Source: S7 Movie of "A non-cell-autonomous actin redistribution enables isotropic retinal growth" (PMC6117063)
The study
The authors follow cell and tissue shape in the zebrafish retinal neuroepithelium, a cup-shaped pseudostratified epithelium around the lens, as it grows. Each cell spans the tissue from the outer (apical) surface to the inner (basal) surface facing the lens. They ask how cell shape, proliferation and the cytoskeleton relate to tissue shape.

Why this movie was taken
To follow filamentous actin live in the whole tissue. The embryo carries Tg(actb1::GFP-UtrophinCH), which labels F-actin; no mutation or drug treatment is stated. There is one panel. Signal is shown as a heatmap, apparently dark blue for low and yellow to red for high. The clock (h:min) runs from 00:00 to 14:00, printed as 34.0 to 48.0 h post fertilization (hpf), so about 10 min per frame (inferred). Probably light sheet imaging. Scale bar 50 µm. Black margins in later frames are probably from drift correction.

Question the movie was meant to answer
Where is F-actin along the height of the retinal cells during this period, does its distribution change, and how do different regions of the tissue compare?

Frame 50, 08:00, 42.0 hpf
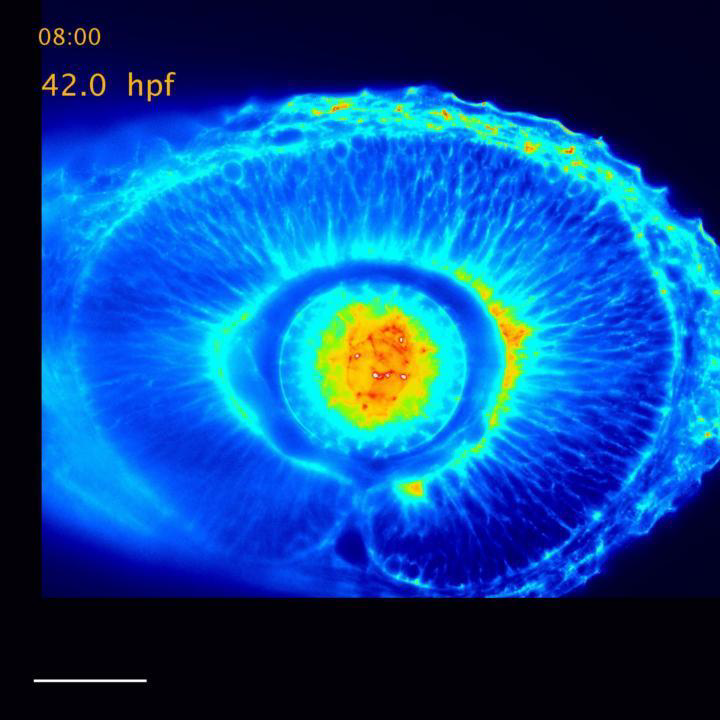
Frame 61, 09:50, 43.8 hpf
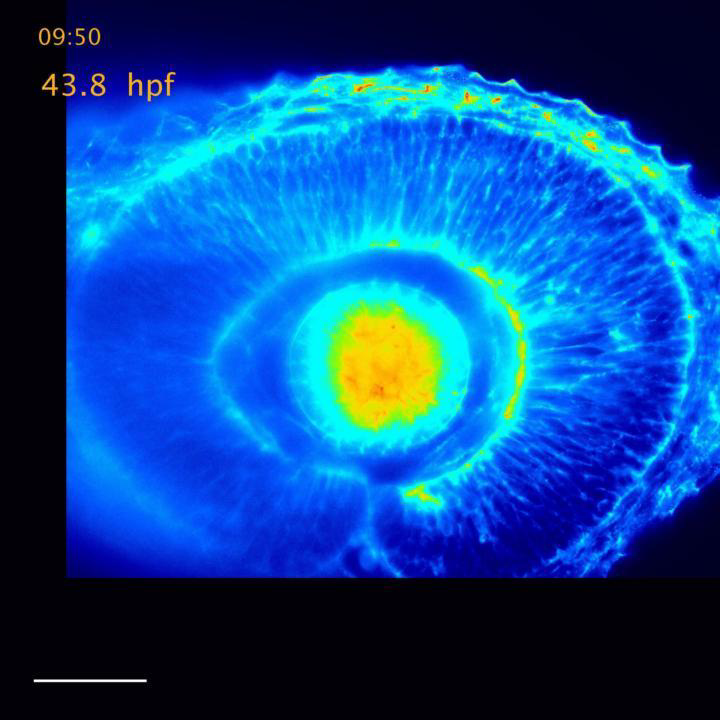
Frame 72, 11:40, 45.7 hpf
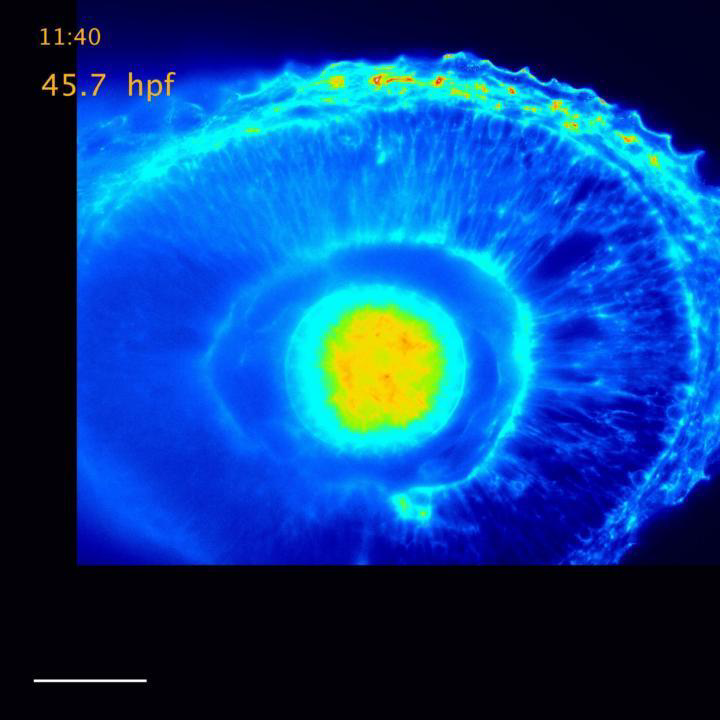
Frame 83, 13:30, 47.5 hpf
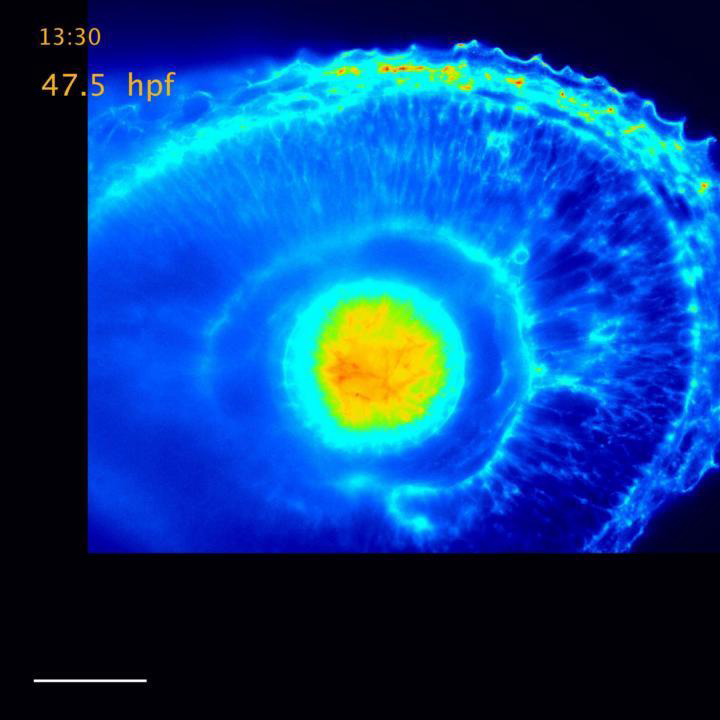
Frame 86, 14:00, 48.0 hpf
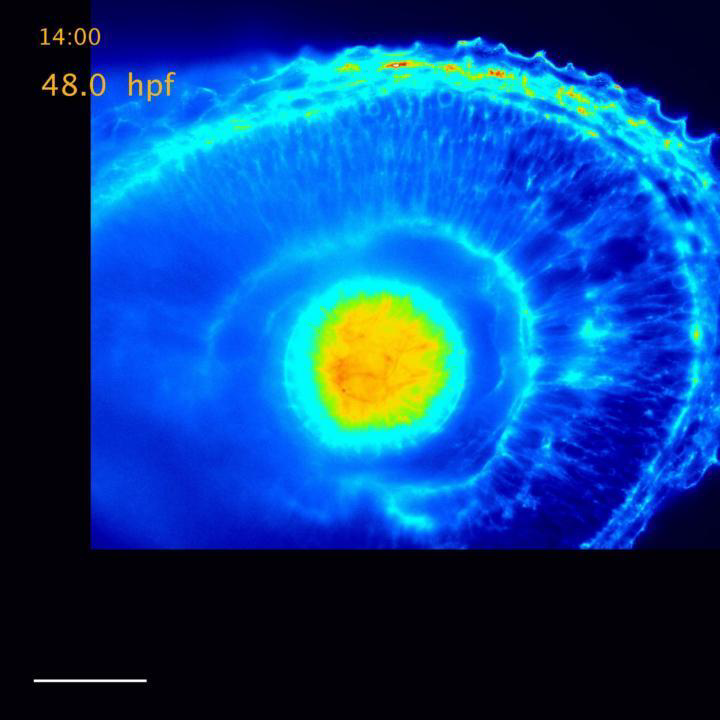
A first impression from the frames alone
Spindle-shaped low-actin compartments, wider than one cell, open between the radial cortices and persist for hours. Seen: from about 11:00 discrete elongated areas with almost no F-actin signal appear. The clearest lies along the cells' radial axis, is roughly 30 by 15 µm by eye, stays near one place through about 12:20, then narrows while others appear around it until 14:00. Intact cortices border it. A light-sheet shadow should run along the illumination axis, but this compartment is oblique and radial. Inference: it could be a clonal column of newborn neurons with thin cortices, a clone that lost reporter expression, or fluid-filled space between cells that have released their lateral contacts. A radial, multi-cell shape fits a clone or coordinated sister differentiation. Light damage is also possible late in a long recording.

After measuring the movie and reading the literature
Dark multi-cell areas appear in late retina
Near the end of a 14 h recording of one growing zebrafish eye, two smooth dark areas, one clearly several cells wide, appear in one sector of the retinal wall; with a single F-actin label it cannot be said whether they are gaps, weakly labelled cells, young neurons or damage.

What cannot be tested comes first: this file holds one plane, one label and one embryo, so the cause of the dark areas is open.

The sighting itself holds. Late in the recording, two dark compartments lie along the cells in one nasal-to-dorsal sector of the retinal wall. In the main one, about 30° above the lens equator, display value falls from 272 to 178 and fine texture from 15.8 to 4.4 between frames 69 and 71, while its flanks stay bright. It is about 8.5-15 µm wide and 24-37 µm long, so several cells across; the second is narrower. Equally dim ventronasal wall keeps cell outlines (texture 7-28) where the main core has 3-4. The dip detector fires in 8 of 16 sampled dorsonasal frames and in 0 of 16 dorsal and 0 of 16 temporal frames over frames 56-86.

Several measurements limit this. The areas are no darker than the ventronasal wall average, and the whole sector dimmed around onset. Hazy wall elsewhere can also have low texture, and faint striations cross some patches. The detector also fires early, at frames 3-24, for reasons I did not verify. Each compartment stays deep for only about 80-90 min. The two fade together near frame 79, and only XY drift was corrected, so opening and closing may be movement through the plane.

My leading reading, at about 35%, is local separation of the wall, perhaps under imaging stress. Bright objects become more extensive in the same sector, but they fluctuate and are unidentified, and the paper calls cell death negligible. A weakly labelled clone is close behind: the paper's injected-label movies contain radial dark columns of strikingly similar shape, one in an hdac1 mutant that cannot differentiate normally. Young neurons with thin cortices remain possible, since neuron number nearly triples between 42 and 48 hpf.

The parts of the source paper read do not report these areas; Fig 5A, which plots this movie, gives actin profiles only to 42 hpf. Eight searches of titles and abstracts found no description. What is new is therefore a sighting of two compartments in one embryo, not a mechanism. The original z-stack around frames 66-82 would show whether they pre-exist in neighbouring planes; a membrane and nuclear label, extracellular dextran, and phalloidin on unimaged siblings at 45-48 hpf would separate gap, clone, neurons and damage.

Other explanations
1. Weakly labelled clone passing through the plane, about 25%. For: S4 and S5 show that uneven label gives radial dark columns. At 4 checked frames of the S5 mutant, dark mean 25-27, vitreous 24-25, flank 128-158; smaller dark patches are visible there by eye from about 38.5 hpf. Slow z movement would explain the joint fading in S7. Against: S7 is a listed transgenic line; no dark column at frames 56-66; it does not span the full wall.
2. Newborn neurons with thin cortices, about 22%. For: late stage, basal to mid-height, striations at basal ends, neurons rising from 3,319 at 42 hpf to 9,462 at 48 hpf by FACS. Against: outlines should remain; gone from the plane in about 90 min; isolated patches rather than a continuous layer. S5 cannot support it, since hdac1 loss blocks differentiation.
3. Haze, focus or shadow, about 10%. For: sector-wide dimming at onset; low texture elsewhere in hazy wall; the compartment near 10° lies almost along the image horizontal. Against: the main one is oblique, closed at both ends, with bright flanks.
4. Splice or large z jump alone, about 5%: frame 69-70 correlation is ordinary (0.50 dorsonasal, 0.58 ventronasal), but dorsal texture fell to 0.33 at 62-63, so plane changes do occur. Slow z drift is not excluded under any reading.
5. One very large or swollen cell, about 3%: mean cell volume is only about 140 µm³.

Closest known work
Nearest opened: PMC6117063 (source). Same: same movie and label, loss of lateral actin through 42 hpf. Different: no discrete multi-cell dark compartments and no actin analysis at 45-48 hpf. What is left as new is only the presence of two such areas in one embryo, cause unknown. PMC4529032 (opened, but only by keyword search for extracellular space, gaps, Utrophin and radial columns, which had no match): inhibitory neuron migration in zebrafish retina; no void found. Abstract openings only: PMC9208757 (horizontal cell migration through crowded retina), PMC10820749 (clearance of dying cells by Müller glia and microglia), PMC5767219 (lamination review). Eight searches of titles and abstracts found no description; passing mentions in full text would be missed.

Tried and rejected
Splice or abrupt jump at onset: correlation ordinary; slow z drift remains possible. Simple dimness: core texture lower than in equally dim ventronasal wall, with overlap at the compartment's apical end. Tangential drift into view: in-place onset in kymographs. Oblique shadow for the main compartment: closed radial shape. Tissue-wide event: dorsal and temporal 0 of 16 sampled frames each, though temporal haze makes that a weak negative. The first S5 texture measurement (7 frames) landed outside the retina or off target and was discarded; 4 frames were repeated at checked positions.

